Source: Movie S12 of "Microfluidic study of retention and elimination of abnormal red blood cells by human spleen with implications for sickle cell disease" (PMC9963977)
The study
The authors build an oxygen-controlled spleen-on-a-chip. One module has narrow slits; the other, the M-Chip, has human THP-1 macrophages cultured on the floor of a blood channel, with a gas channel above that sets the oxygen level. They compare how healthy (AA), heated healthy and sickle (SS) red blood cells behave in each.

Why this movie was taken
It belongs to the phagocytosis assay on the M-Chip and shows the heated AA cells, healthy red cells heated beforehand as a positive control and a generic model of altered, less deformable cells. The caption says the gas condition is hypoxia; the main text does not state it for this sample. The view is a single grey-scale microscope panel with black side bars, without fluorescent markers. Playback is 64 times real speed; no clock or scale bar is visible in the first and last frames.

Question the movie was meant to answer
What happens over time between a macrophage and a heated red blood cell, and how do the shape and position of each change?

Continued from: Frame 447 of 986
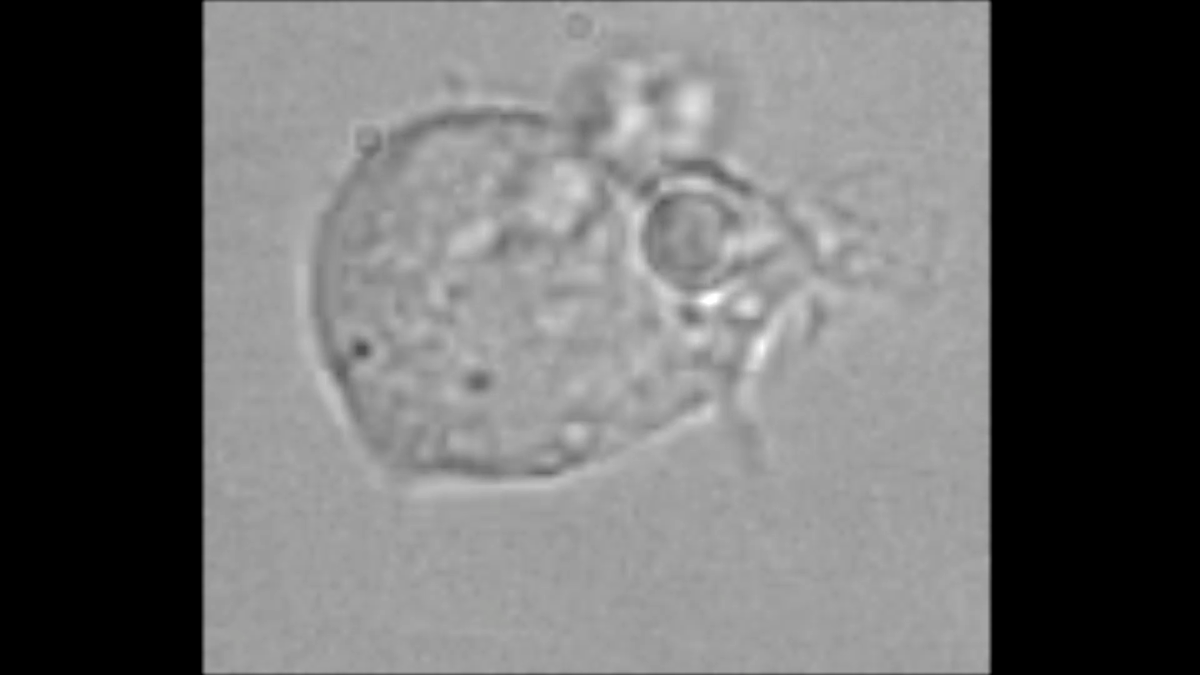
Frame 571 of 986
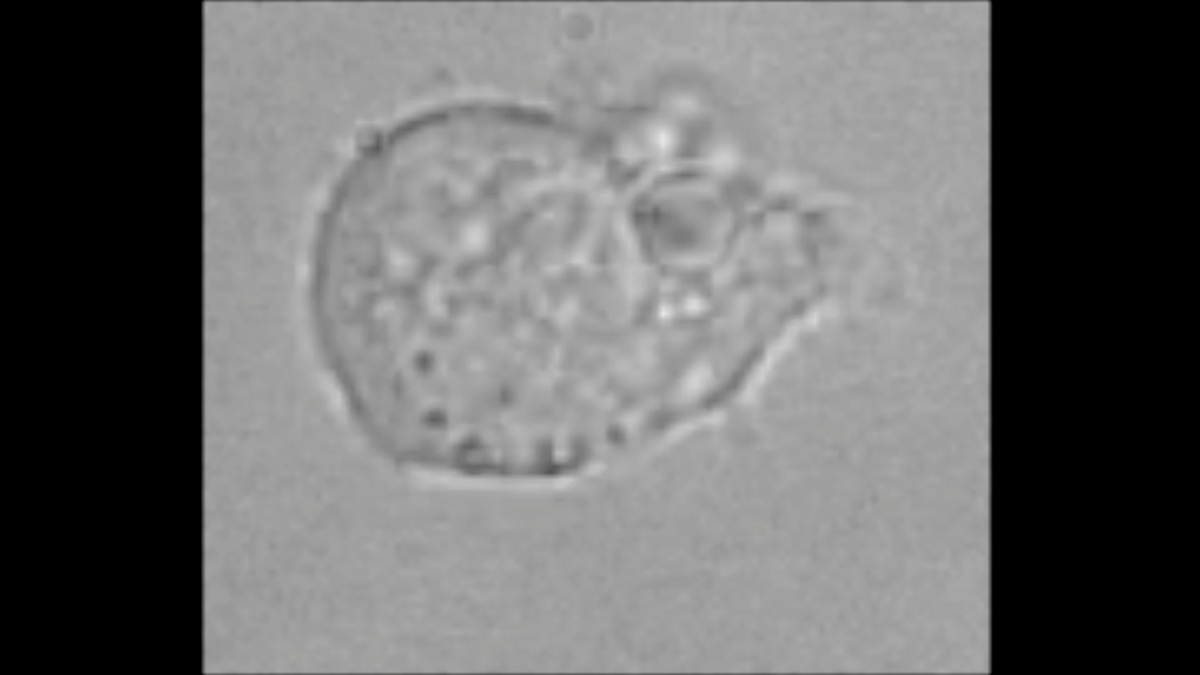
The macrophage has probably finished enclosing the red cell, which stays whole inside what may be a phagosome. The pole first fills out beyond it into a broad, blunt protrusion with a looped tip, so continuous cytoplasm now lies on its outer side. A second contour separates along that flank, as expected for a phagosome membrane or cup wall set off by a thin gap. The target no longer moves inward; it shifts back toward the upper margin by about a fifth of its diameter.

The target's dark content then becomes uneven and its sharp edge fades, yet its rim can still be traced as a nearly round, full-sized outline. Focus, tilt or overlying ruffles explain this better than compression or haemoglobin loss, so there is no clear sign of digestion, and sealing is unproven. Small bright bodies persist beneath the target, perhaps vesicles or remaining folds.

The macrophage then winds down its protrusions: the blunt pole tapers into a cone, the lower spike shortens late, and the margin there smooths. The lobed projection sinks closer to the body, while the large pale compartment, possibly a vacuole, shrinks and loses contrast.

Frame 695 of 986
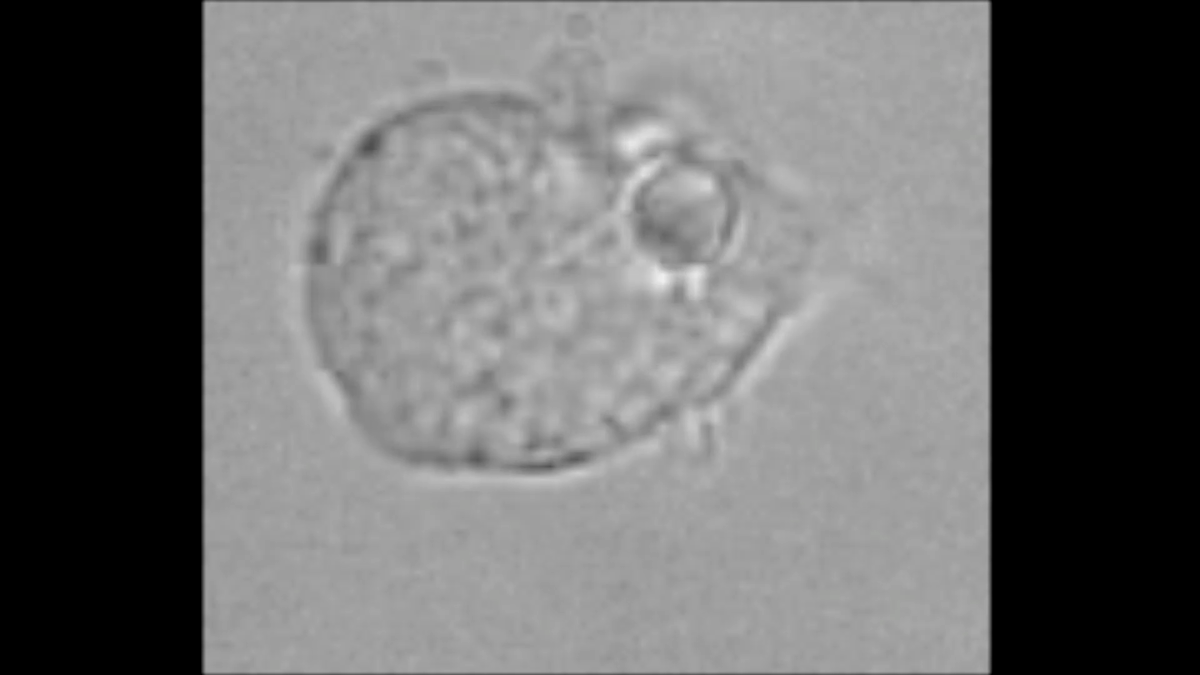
The macrophage now holds the red cell in what is probably a stable, fluid-lined phagosome, and the target looks intact. Its faded edge sharpens again early in the interval. The second arc along the outer flank persists, as expected for a phagosome membrane set off from the red cell by a thin gap, although a deep open cup could look the same. The target keeps its size, and its uneven darkness shifts from view to view, more like focus or tilt than haemoglobin loss.

With the target no longer moving inward, the macrophage relaxes its front. The pole briefly sharpens to a point, then shortens and thins into a faint veil, probably as actin-supported protrusion gives way to retraction. Ruffling continues locally: the lobed projection compacts, a faint new protrusion rises beside it, and the lower margin becomes beaded, then bears short spikes. The large pale compartment is no longer distinguishable.

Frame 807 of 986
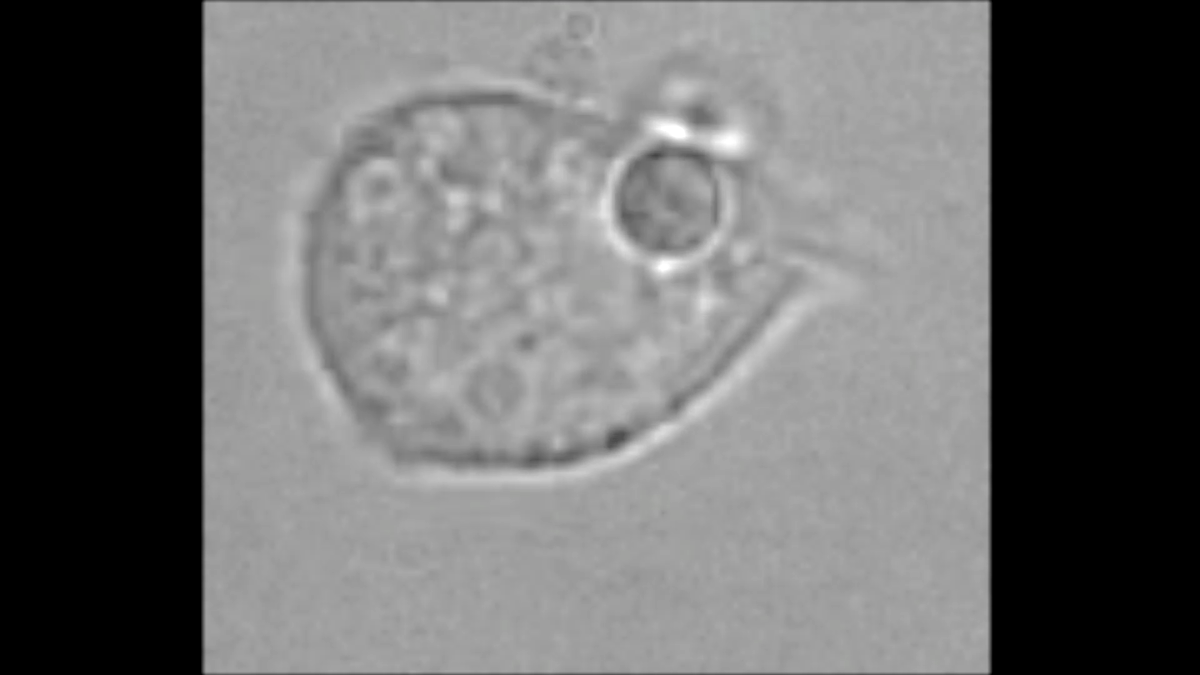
The macrophage keeps the red cell, still round and full-sized, and moves it slightly deeper into the body, by about a fifth of its diameter. Such a shift could come from cytoskeletal transport of a phagosome or from reshaping of the whole front. The second arc along the outer flank disappears by mid-interval and a more even halo surrounds the target, so the stable, fluid-lined gap suggested earlier is less certain. The target's darker, more uniform interior accompanies a focus change; there is no sign of digestion.

The macrophage also remodels its front: the lower spikes withdraw early and that margin smooths, while the pole sharpens into a tapered tip. The refractile ruffle beside the target reorganises over its upper, outer side, so membrane activity continues there and closure remains unproven.

In the far side of the body, two large, rounded compartments briefly become distinct, then fade. They may be nuclear lobes or vacuoles passing through focus; smaller ring-like vesicles are clear afterwards.

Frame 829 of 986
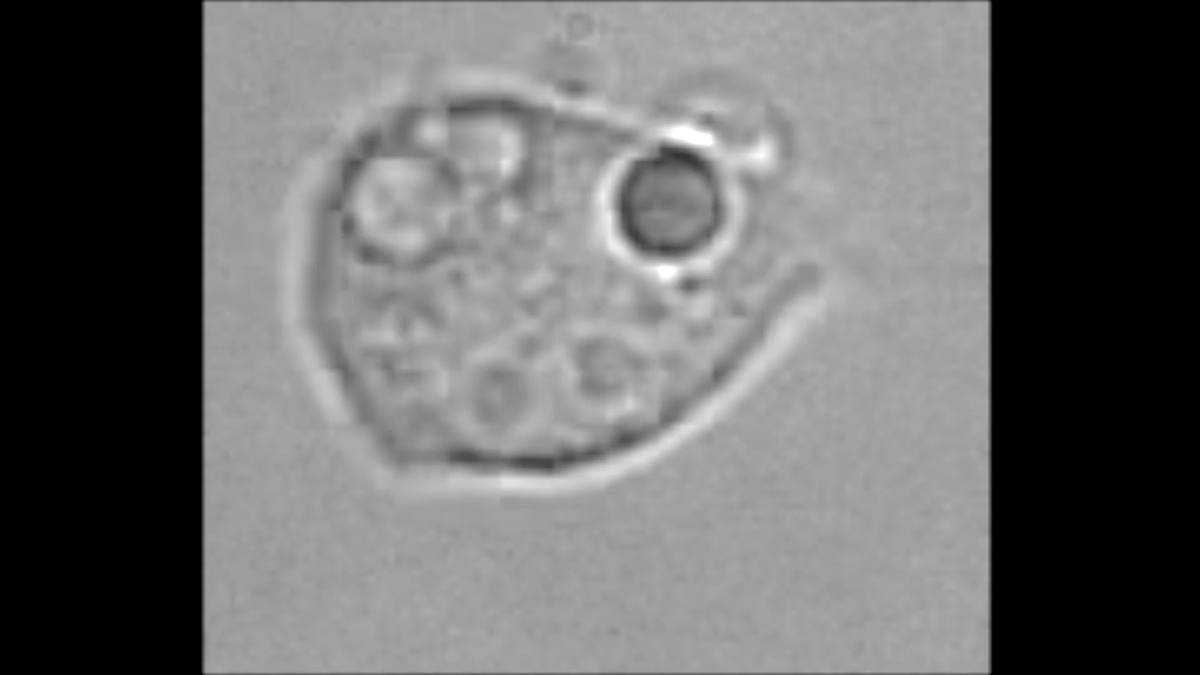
The macrophage keeps the red cell in place without visibly digesting it, while retracting the pole beyond it. The target stays round, full-sized and nearly stationary. Its interior darkens, pales and darkens again as focus jumps back and forth, so this is not evidence of haemoglobin loss. The small bright body beneath it draws out into a short tail and then compacts, perhaps a membrane fold or vesicle being remodelled.

At the pole, fine spikes appear briefly, then fade, and the tapered tip shortens into a blunt edge, as expected when actin-supported protrusion gives way to retraction. Only a faint veil now spans the gap between that edge and the ruffle above the target, which spreads slightly outward. Closure on the outer side therefore remains unproven.

The two large far-side compartments return in the same region, and their contrast flips with each focus jump. When the red cell is darkest they are pale with dark rims, so they are less dense than the cytoplasm. That suits fluid-filled vacuoles, but also nuclear lobes, because nucleoplasm is less dense than cytoplasm in other human cell lines (PMC7732746).

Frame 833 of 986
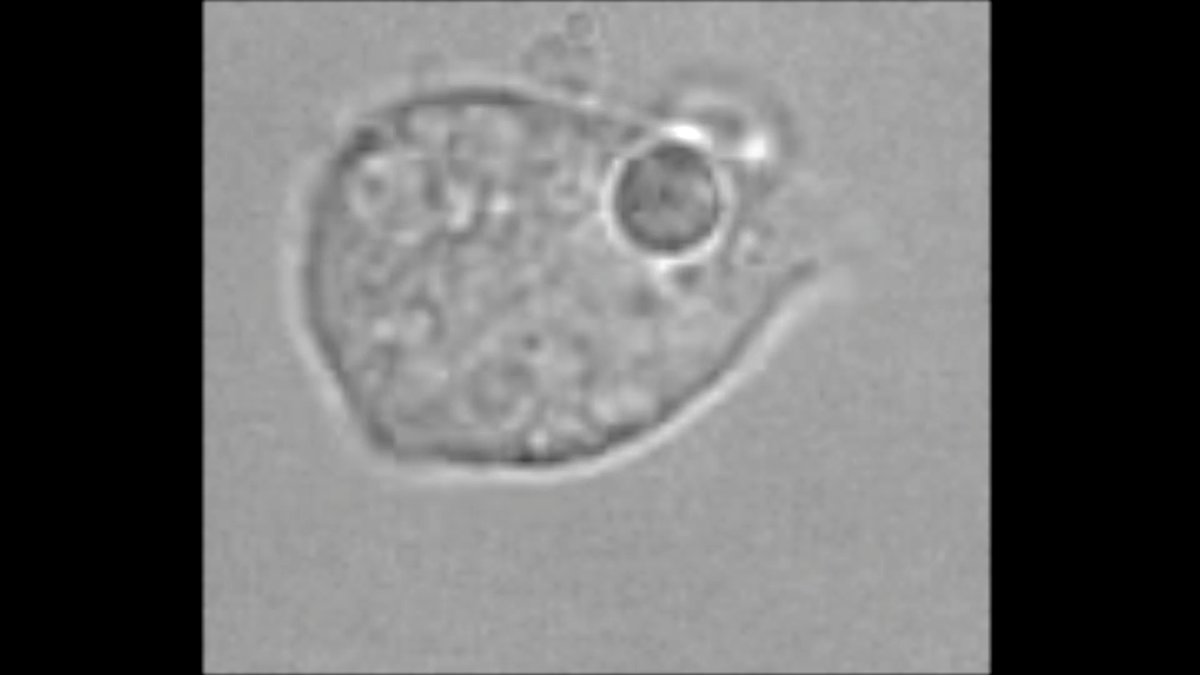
The macrophage holds the red cell steadily over this very short interval, with no sign of further inward movement or digestion. The target stays round and full-sized. Its interior turns paler and mottled, with a small dark centre, but organelles throughout the macrophage change contrast at the same time, so a focus shift explains this better than haemoglobin loss.

The new focal plane shows fine granules on the target's outer side, in the gap between the ruffle and the blunt pole, where the last note saw mainly a faint veil. Thin cytoplasm therefore probably spans part of that gap, which modestly favours enclosure, although membrane folds above or below the target could look the same and sealing remains unproven.

The two large far-side compartments lose contrast but keep their rounded outlines, and one now shows a small dark spot inside. A dense spot within a less dense body would fit a nucleolus in a nuclear lobe, since nucleoli are denser than both nucleoplasm and cytoplasm (PMC7732746). This tips the balance modestly toward a lobed nucleus, although a granule above or below a vacuole could look the same.

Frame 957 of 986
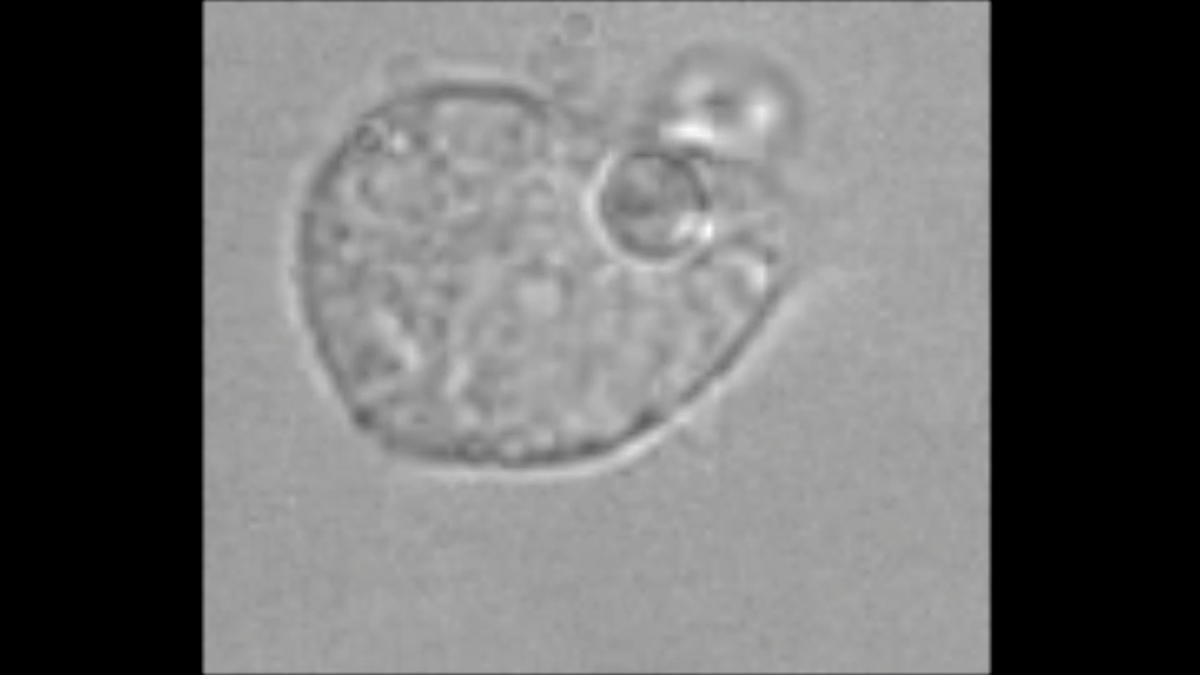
The macrophage keeps the red cell and fills in the front around it, so enclosure looks more likely, though sealing is still unproven. The bright ruffle first drops against the target's upper outer flank, then rises again as a rounded, lobed projection that swells outward from mid-interval. Below it, a dark margin now runs from the target's upper side toward the pole, where the gap previously held only a veil and scattered granules. Actin-driven ruffling followed by spreading of thin cytoplasm would explain this; pressure-driven blebbing could also inflate the projection.

Meanwhile the pole shortens into a blunt, folded edge, and the upper margin curls inward just before the target, leaving the body rounder, probably through cortical contraction.

The red cell stays round and full-sized, with only a slight inward shift. Pale patches near its outer lower flank come and go, ending as small bright spots on its edge. Overlying folds or vesicles explain these better than digestion.

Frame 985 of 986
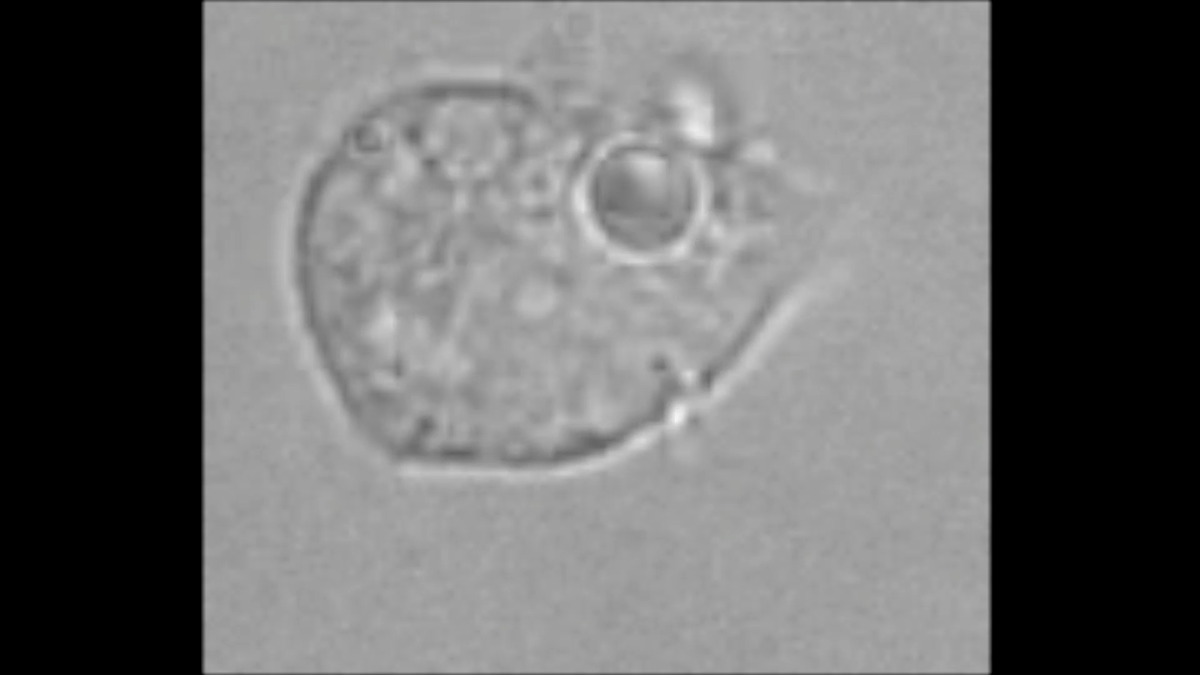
The macrophage now surrounds the red cell with granular cytoplasm, the strongest evidence for engulfment so far. Early on, the bright spots on the target's outer lower flank and the folds at the pole disappear. Cytoplasm then spreads beyond the target into a thin, pointed veil, reversing the pole's earlier shortening, and by the end an almost continuous halo rings the red cell. Actin-driven spreading probably fills this front, while the large lobed ruffle collapses to a small bright knot, mostly in one quick step, as expected from retraction or deflation of a bleb.

The red cell stays round and full-sized, and shifts inward by about a tenth of its diameter. The pale wedge inside it appears as the ruffle collapses and is more likely an overlying fold or refraction than haemoglobin loss. On the lower margin, a pucker forms with a transient dark body, perhaps a fold or vesicle.

The movie therefore ends with probable internalisation and no visible digestion; without a membrane or pH marker, phagosome sealing stays unproven.

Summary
A THP-1-derived macrophage holds a heated red cell, works membrane around it and probably takes it up. Times are frame numbers, since the frame rate isn't given.

From frames 1 to about 327, the macrophage tethers the red cell without net ingestion. Its ruffles, folds and spikes extend and withdraw repeatedly, and early cup candidates (around frames 37, 157 and 205) fail, while the red cell slides along the margin by more than half its diameter. Between 327 and 393, folds regather, the red cell is stretched into an oval, then rounds up as it starts moving inward. That move is sustained, mostly between about 373 and 421. By 447 the red cell lies inside the macrophage's contour, with a continuous edge over its upper side. This fits actin-driven cup extension with contractile pulling, although neither protein is labelled.

After that, the red cell creeps along the upper margin toward the macrophage's far side, with no lasting approach to the body's centre, while the pole repeatedly retracts and respreads. By 985, granular cytoplasm and a nearly continuous halo surround a round, full-sized target.

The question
The movie answers this partly. The macrophage changes from an asymmetric cell with a folded pole beside an exposed target (frames 1 and 157) to a body whose contour includes the target (447, 807), ending with a thin, pointed veil beyond it (985). The red cell ends about one diameter from where it started. Its approach to the macrophage's centre, about 0.6 diameter, comes almost entirely between 365 and 447. It stays round and similar in size, apart from the oval between about 335 and 390, when it is up to a quarter longer than wide. The movie gives strong evidence for engulfment. It doesn't prove phagosome sealing, shows no digestion, and cannot isolate the effect of heating or hypoxia from one cell pair.

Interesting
1. The red cell is held for more than a third of the movie, then drawn in over about 50 frames. Uptake may need a threshold of receptor engagement or a favourable ruffle position. I'm confident of the delay, but not its cause. Test: image labelled actin and receptors across many pairs, varying opsonin or blocking phosphatidylserine recognition.

2. The red cell lengthens on one axis and narrows on the other, with its outlined area nearly unchanged, and recovers as it moves in. That favours squeezing over tilt, so this heated cell probably keeps some elasticity. Macrophages constrict soft particles in a similar way, and these can regain their shape on entry (PMC8585483). The non-sickled SS cell in Movie S10 folds far more. Confidence is moderate, because the view is two-dimensional. Test: fast three-dimensional imaging of labelled red-cell membrane, with myosin II inhibition and cells heated to different degrees.

3. The target keeps its size and outline long after entering the contour, whereas the sickled cell in Movie S13 loses its outline inside the macrophage. Phagosome maturation may be slow, perhaps further delayed by hypoxia, or the cup may remain open. I'm fairly confident of the persistence, but the reason is a guess. Test: longer imaging with a pH-sensitive label and an external quencher, in normoxia and hypoxia.

